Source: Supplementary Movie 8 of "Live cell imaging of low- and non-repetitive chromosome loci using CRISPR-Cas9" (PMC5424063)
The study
The authors label chosen DNA sites in living human cells with catalytically inactive Cas9 (dCas9), guided by single-guide RNAs, and follow where these sites are and how they move.

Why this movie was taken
It is part of a fluorescence recovery after photobleaching (FRAP) test. U2OS cells stably expressing dCas9-GFP were transduced with a lentivirus carrying a guide RNA against telomeres. The single grey channel is dCas9-GFP; bright spots are telomeres carrying the label. Telomeres highlighted with coloured ellipses, green or red, were bleached with a focused 488 nm beam. HiLo microscopy, 300 ms per frame; printed clock 0 to 95 s. Scale bar 6 µm. The moment of bleaching is not stated.

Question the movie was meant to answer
After its fluorescence is bleached, does a dCas9-labelled telomere regain signal, and if so how much and how fast?

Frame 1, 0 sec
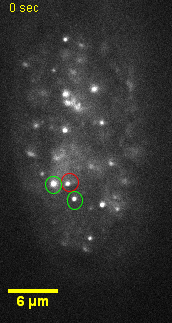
This is a living U2OS nucleus in which dCas9-GFP, steered by a telomere guide RNA, sits on the TTAGGG repeats at chromosome ends. Because the Cas9 is catalytically dead, it binds without cutting, and the repeats let many copies load onto one telomere, so each stands out as a bright spot. The fainter haze between spots probably combines unbound or briefly sampling dCas9-GFP with out-of-focus light.

The experiment asks how firmly that bound pool is held. Bleaching destroys the GFP's fluorescence but should leave the protein in place, so a telomere can regain signal only if dark complexes leave and fluorescent ones from the nucleoplasm replace them. In other work, dCas9 on well-matched targets stays bound for minutes to hours, which predicts little recovery within 95 s.

At 0 s all three ringed telomeres are still bright, so this looks like the pre-bleach state. Unringed telomeres elsewhere in the nucleus can serve as controls for imaging loss and focus drift. Spots differ widely in brightness, partly through focal depth, but probably also through repeat length: U2OS cells maintain telomeres by recombination (ALT), which leaves lengths very uneven. The tight group near mid-nucleus may be clustered telomeres, also common in ALT cells.

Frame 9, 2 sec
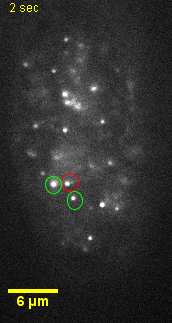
The bound dCas9-GFP pool is still intact and bleaching has not yet happened: all three ringed telomeres keep bright, compact spots at 2 s, so this interval serves as the pre-bleach baseline.

What the nucleus does show is chromatin jitter. The lower green-ringed telomere creeps by roughly 0.15 µm while its red-ringed neighbour barely moves, so at least part of this is local motion rather than the whole nucleus drifting. It probably reflects thermal and ATP-dependent agitation of a chromosome end tethered by its surrounding chromatin. The mid-nuclear group stays together, which fits clustering, although 2 s is too short to show a physical link.

Brightness also wavers without any bleaching: the telomere nearest the upper end of the nucleus dims, while a small one below it brightens. Opposite changes in neighbours suggest movement through the thin focal layer rather than dCas9 leaving or loading, so a later small rise at a single telomere will not by itself prove exchange.

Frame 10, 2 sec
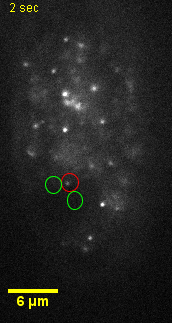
The bleach has now been delivered: GFP on the targeted telomeres has gone dark, while the telomeric DNA and most of its bound dCas9 are presumably still in place. Both green-ringed telomeres drop into background within the same printed second, whereas the bright unringed telomere a few micrometres away persists. So sudden and local a loss fits photobleaching, not dCas9 release or a nucleus-wide focus shift.

The red-ringed telomere keeps a faint spot at its old position, probably GFP that escaped the beam. This remnant, not zero, is its starting point for measuring recovery.

The beam reached beyond the rings: a small telomere beside the left green-ringed one has also vanished, and the haze around the targets is darker, so nearby unbound dCas9-GFP was probably bleached too. Free protein should remix quickly, so returning haze would report diffusion; only a compact spot reappearing would suggest new binding. Several spots just outside the rings have dimmed, making more distant telomeres the safer controls.

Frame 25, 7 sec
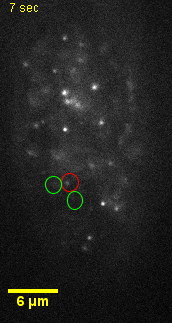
The unbound dCas9-GFP flows back around the bleached telomeres within these first five seconds, yet the telomeres do not load it. Haze beside the targets, cut to about a fifth by the bleach, nearly doubles by 7 s while haze elsewhere in the nucleus slowly declines. That fits free protein diffusing in from unbleached nucleoplasm, though part of the glow may come from other depths.

Both green-ringed sites still hold no more than about a tenth of their earlier light, and the red-ringed remnant persists without growing. Fluorescent complexes are therefore probably available nearby, so lack of supply is a weaker explanation and bleached dCas9 still occupying the repeats a stronger one. The haze stays below its pre-bleach level, so supply is reduced rather than normal.

Distant telomeres stay visible with modest dimming, so a gross focus loss does not explain the dark targets. Chromatin continues to jiggle: the mid-nuclear group shifts about 0.1 µm together while a telomere to its lower right moves the other way. A telomere beside the bright lower control sharpens, probably by entering focus.

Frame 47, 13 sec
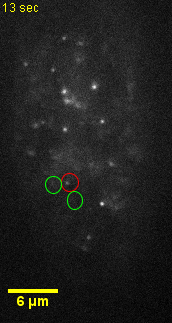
Bleached dCas9-GFP is still not being replaced on these telomeres by about ten seconds after the bleach. Both green-ringed sites remain at background although the haze around them has partly returned. The red-ringed remnant dims at 11 s, brightens at 12 s and weakens again at 13 s, with no sustained rise. Stepwise loading of new fluorescent complexes should build up signal, so this flicker more likely reflects small axial movements, with noise adding to it.

Unbleached telomeres show how large such swings can be: one near the upper end of the nucleus flares at 11 s and fades within a second. The neighbour of the bright lower control, which had sharpened earlier, now dissolves into haze, supporting passage through the focal layer. The small telomere above the mid-nuclear group and a member of that group each move only about 0.1-0.2 µm, consistent with locally constrained chromatin motion.

Some controls dim while others hold, so focus changes and imaging bleaching could hide a small recovery, but not a rapid, substantial one.

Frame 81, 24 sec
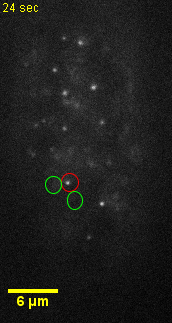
The red-ringed telomere now shows its first sustained rise in dCas9-GFP signal, about 20 s after the bleach, while both green-ringed telomeres stay dark. Its remnant is barely visible at 15 s, strengthens from about 18 s and is a bright, compact spot at 24 s, in almost the same place.

New fluorescent complexes binding vacated repeats could produce this, but two equally treated neighbours showing nothing argues against a general fast exchange. More likely, this partly bleached telomere moved into the focal layer; if so, the faint remnant seen earlier underestimated its surviving GFP.

Unbleached telomeres make similar excursions: the small one above the mid-nuclear group brightens until 22 s and then drops, while one near the upper end of the nucleus brightens by 24 s. The mid-nuclear group's lower members blur and fade, yet its upper member dims and then partly returns, suggesting axial chromatin movement with some imaging bleaching.

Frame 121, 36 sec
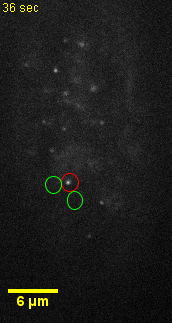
The dCas9-GFP on the red-ringed telomere dips and then returns, which is not the steady climb expected from net loading of new complexes. Its spot weakens by 26-30 s, then is bright again from 33 s and remains compact at 36 s, in nearly the same place. This strengthens the earlier reading that surviving label is moving through the focal layer, although slow exchange beneath the swings cannot be excluded. Both green-ringed telomeres are still dark more than 30 s after the bleach, consistent with long dCas9 residence.

Unbleached telomeres have diverged: the bright lower control and several mid-nuclear ones fade or blur, while one above the mid-nuclear group dims at 26 s and recovers. Normalising the red-ringed telomere to the fading controls would therefore exaggerate its recovery.

The two telomeres at the upper end move together about 0.3 µm toward mid-nucleus, while the two lower controls shift slightly the opposite way. Such regional motion probably reflects local chromatin movement or slight nuclear deformation, not rigid drift.

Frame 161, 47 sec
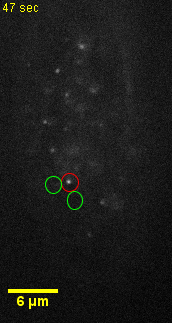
The red-ringed telomere makes its largest gain in dCas9-GFP signal here, while both green-ringed telomeres remain dark about 45 s after the bleach. Its compact spot brightens by more than half between 36 and 42 s, to about two and a half times the remnant left by the bleach, holds through 45 s and slips by 47 s. Such a rise and plateau could pass for a completed partial recovery. However, the spot is also about a tenth narrower than just after the bleach, and its flicker partly follows that of the unbleached telomere left of the upper end, both expected if surviving label has moved closer to focus. Slow exchange could still contribute.

Unbleached telomeres again swing without any bleach: the one left of the upper end peaks at 45 s and drops by 47 s, while the uppermost dims at 44-45 s and then returns. In mid-nucleus, a telomere at the left side sharpens as two companions fade, so a single focus shift or uniform imaging bleaching cannot explain them all.

The uppermost telomere moves about 0.3 µm toward mid-nucleus and the lower controls shift slightly up to meet it. Together with the earlier opposed shifts, this favours slight nuclear deformation, perhaps mild shortening, over rigid drift.

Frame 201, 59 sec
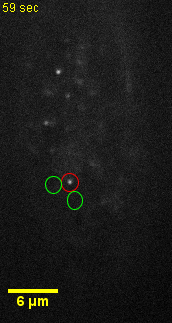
The bleached dCas9-GFP is still not visibly replaced nearly a minute after the bleach: both green-ringed telomeres stay dark. The red-ringed telomere is bright again at 50-51 s, then loses roughly a third of its peak by 59 s while remaining compact. Continuing net loading should not reverse like this, so surviving label changing depth, with some imaging bleaching, remains the better explanation.

Unbleached telomeres set the scale of such changes. The uppermost one fades between 47 and 50 s to a barely visible focus, while its left neighbour brightens strongly. The lower control also loses its compact spot by 59 s. Darkness alone therefore does not prove that bleached dCas9 is retained, since a green-ringed telomere could also leave focus, although both staying dark beside a focused neighbour still argues against rapid exchange.

Telomeres in the left half of the nucleus, including the red-ringed one, shift about 0.1-0.2 µm toward its midline, while a right-hand mid-nuclear telomere moves slightly the opposite way. Whole-nucleus or stage drift would carry them all together, so gentle inward deformation or tilting fits better, with little further shortening along the long axis in this interval.

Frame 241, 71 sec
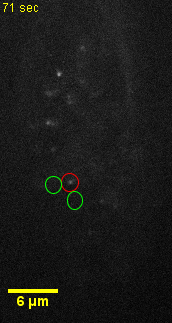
The red-ringed telomere loses much of the dCas9-GFP signal it had seemed to regain, while both green-ringed telomeres stay dark nearly 70 s after the bleach. Its spot is still bright at 62 s, weakens through 63-65 s and is faint by 68-71 s, almost in place. It also broadens as it dims, so surviving label leaving focus, plus some imaging bleaching, fits better than loss of newly loaded complexes. Some dCas9 release cannot be excluded.

The bright telomere left of the upper end stays strong to 68 s, so uniform bleaching is not enough to explain the loss. The uppermost telomere, followed as a weak focus since its earlier fading, sharpens again by 71 s, so its label had not been lost.

Below the bright telomere, a small one blurs and becomes two faint foci about 0.7 µm apart. A neighbour spreads into a hollow ring at about the same time, the typical look of a point far out of focus, so the pair may be a defocused image or a second telomere coming into view; separating sister telomeres are a weaker guess. Upper and left mid-nuclear telomeres move about 0.2-0.3 µm inward and the red-ringed one only about 0.1 µm, so uneven nuclear deformation or tilting explains this better than drift.

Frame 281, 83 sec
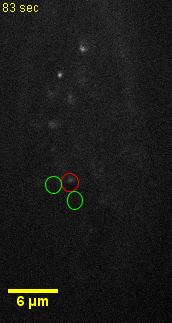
The dCas9-GFP on both green-ringed telomeres is still not visibly replaced about 80 s after the bleach. The red-ringed telomere keeps a weak spot through 81 s, then blurs by 83 s after creeping about 0.2 µm toward mid-nucleus. It ends with no clear net recovery, consistent with slow exchange, although focus loss and imaging bleaching limit what a small gain could show.

The uppermost telomere, never ringed, brightens nearly threefold across this interval and is strong and compact at 83 s. It can be followed from its earlier fading at 47-50 s, so its label was hidden by depth rather than lost. Its slow rise mimics a recovery curve, so a gradual increase alone cannot identify dCas9 exchange. Mid-nuclear telomeres meanwhile spread into blurred or hollow ring shapes, as defocused points do, and the bright one between barely changes, so slight nuclear tilting is possible alongside local chromatin motion.

The two faint foci noted earlier blend into one patch by 75-77 s, giving no support for lasting sister-telomere separation.

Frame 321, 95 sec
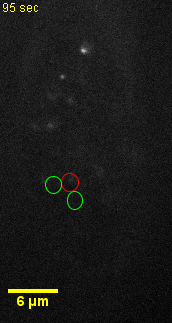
The bleached telomeres end the movie without visible replacement of their dCas9-GFP: both green-ringed sites are still dark about 93 s after the bleach. The red-ringed telomere holds a faint spot to about 89 s, then sinks to a broad trace near background by 93-95 s, so none of its earlier gain lasts. Surviving label leaving focus, plus imaging bleaching, remains the likeliest reason, though some release is possible.

The uppermost telomere instead brightens to about 91-93 s, while its left neighbour fades. Both move about 0.2-0.35 µm toward mid-nucleus. The red-ringed telomere has crept toward mid-nucleus from the other side during the second half of the movie, so the two ends have converged, which fits slight nuclear deformation or tilting rather than drift.

With the lower controls gone too, late darkness is weak evidence. The stronger test is 34-62 s, when the red-ringed telomere was mostly in focus and its neighbours stayed dark, although fluorescent dCas9-GFP had returned to the haze around them. This argues against fast exchange and fits dCas9 staying bound for minutes or longer, but sets no off-rate.

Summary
A guide RNA directs dCas9-GFP to the telomeric repeats, where many copies bind without cutting and make each chromosome end a bright spot. Bleaching darkens GFP but should leave the protein on the DNA, so real recovery requires dark complexes to leave and fluorescent ones to bind.

All three ringed telomeres were bright before the bleach at about 2 s. Both green-ringed ones then lost at least about nine tenths of their signal and showed no rise to 95 s. Haze around them nearly doubled within five seconds, so free dCas9-GFP probably returned without loading onto them. The red-ringed telomere kept roughly a quarter of its light, brightened from about 16-18 s, dipped at 26-33 s, peaked at 41-51 s, faded by 68-71 s and was near background at the end.

Unbleached telomeres also brightened and vanished, some as blurred or hollow rings typical of defocus, and imaging itself probably bleached GFP. Up to about 56 s the red-ringed telomere's flicker partly followed that of a distant unbleached telomere. It was also slightly narrower when brightest and broader as it faded. Its reversals therefore fit surviving label changing depth better than steady reloading alone.

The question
The movie answers this partly. Two of three bleached telomeres regained no visible dCas9-GFP in about 93 s. The red-ringed one regained a compact spot, reaching at most about 60% of its pre-bleach light (an upper limit because the camera display was saturated before the bleach), but lost it again. The authors' caption calls this partial recovery; the frames do not separate it from a focus change. Compare 0 s (pre-bleach), 7 s (dark targets, faint remnant, haze returning), 42 and 51 s (red-ringed spot brightest, green-ringed sites dark) and 95 s (all near background).

Fast, general exchange is thus unlikely, and binding lasting minutes or longer fits. The companion movie of another cell likewise shows no return of two bleached telomeres by 30 s, and other FRAP work reports residence of hours in living cells [PMC12805899]. Slow exchange, or real exchange at the red-ringed telomere alone, remains possible. Incomplete bleaching, focus changes and fading controls prevent a reliable recovery fraction or rate from being measured.

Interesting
1. The red-ringed telomere behaved unlike its neighbours. Depth change explains its fast swings (moderate confidence) and perhaps its slow rise; telomere-specific dCas9 exchange is possible (low to moderate). Repeating the bleach with fast z-stacks and a second-colour TRF1 label would separate these.

2. Between 36 and 95 s upper and mid-nuclear telomeres moved about 0.8-1.1 µm inward, while the red-ringed telomere, from the lower half, moved about 0.6 µm with its lengthwise motion toward them. Opposed motion argues against simple drift and suggests nuclear deformation or tilting (moderate confidence), which could also carry telomeres through focus. Whether the imaging light causes it is unknown. Tracking telomeres in 3D with a lamin marker at several light doses would test both.

3. The mid-nuclear group moved together early on. It could be an ALT-associated telomere cluster in a PML body (low confidence, since chance overlap in projection is possible). PML co-labelling, 3D tracking and PML depletion would test whether its members are physically linked.

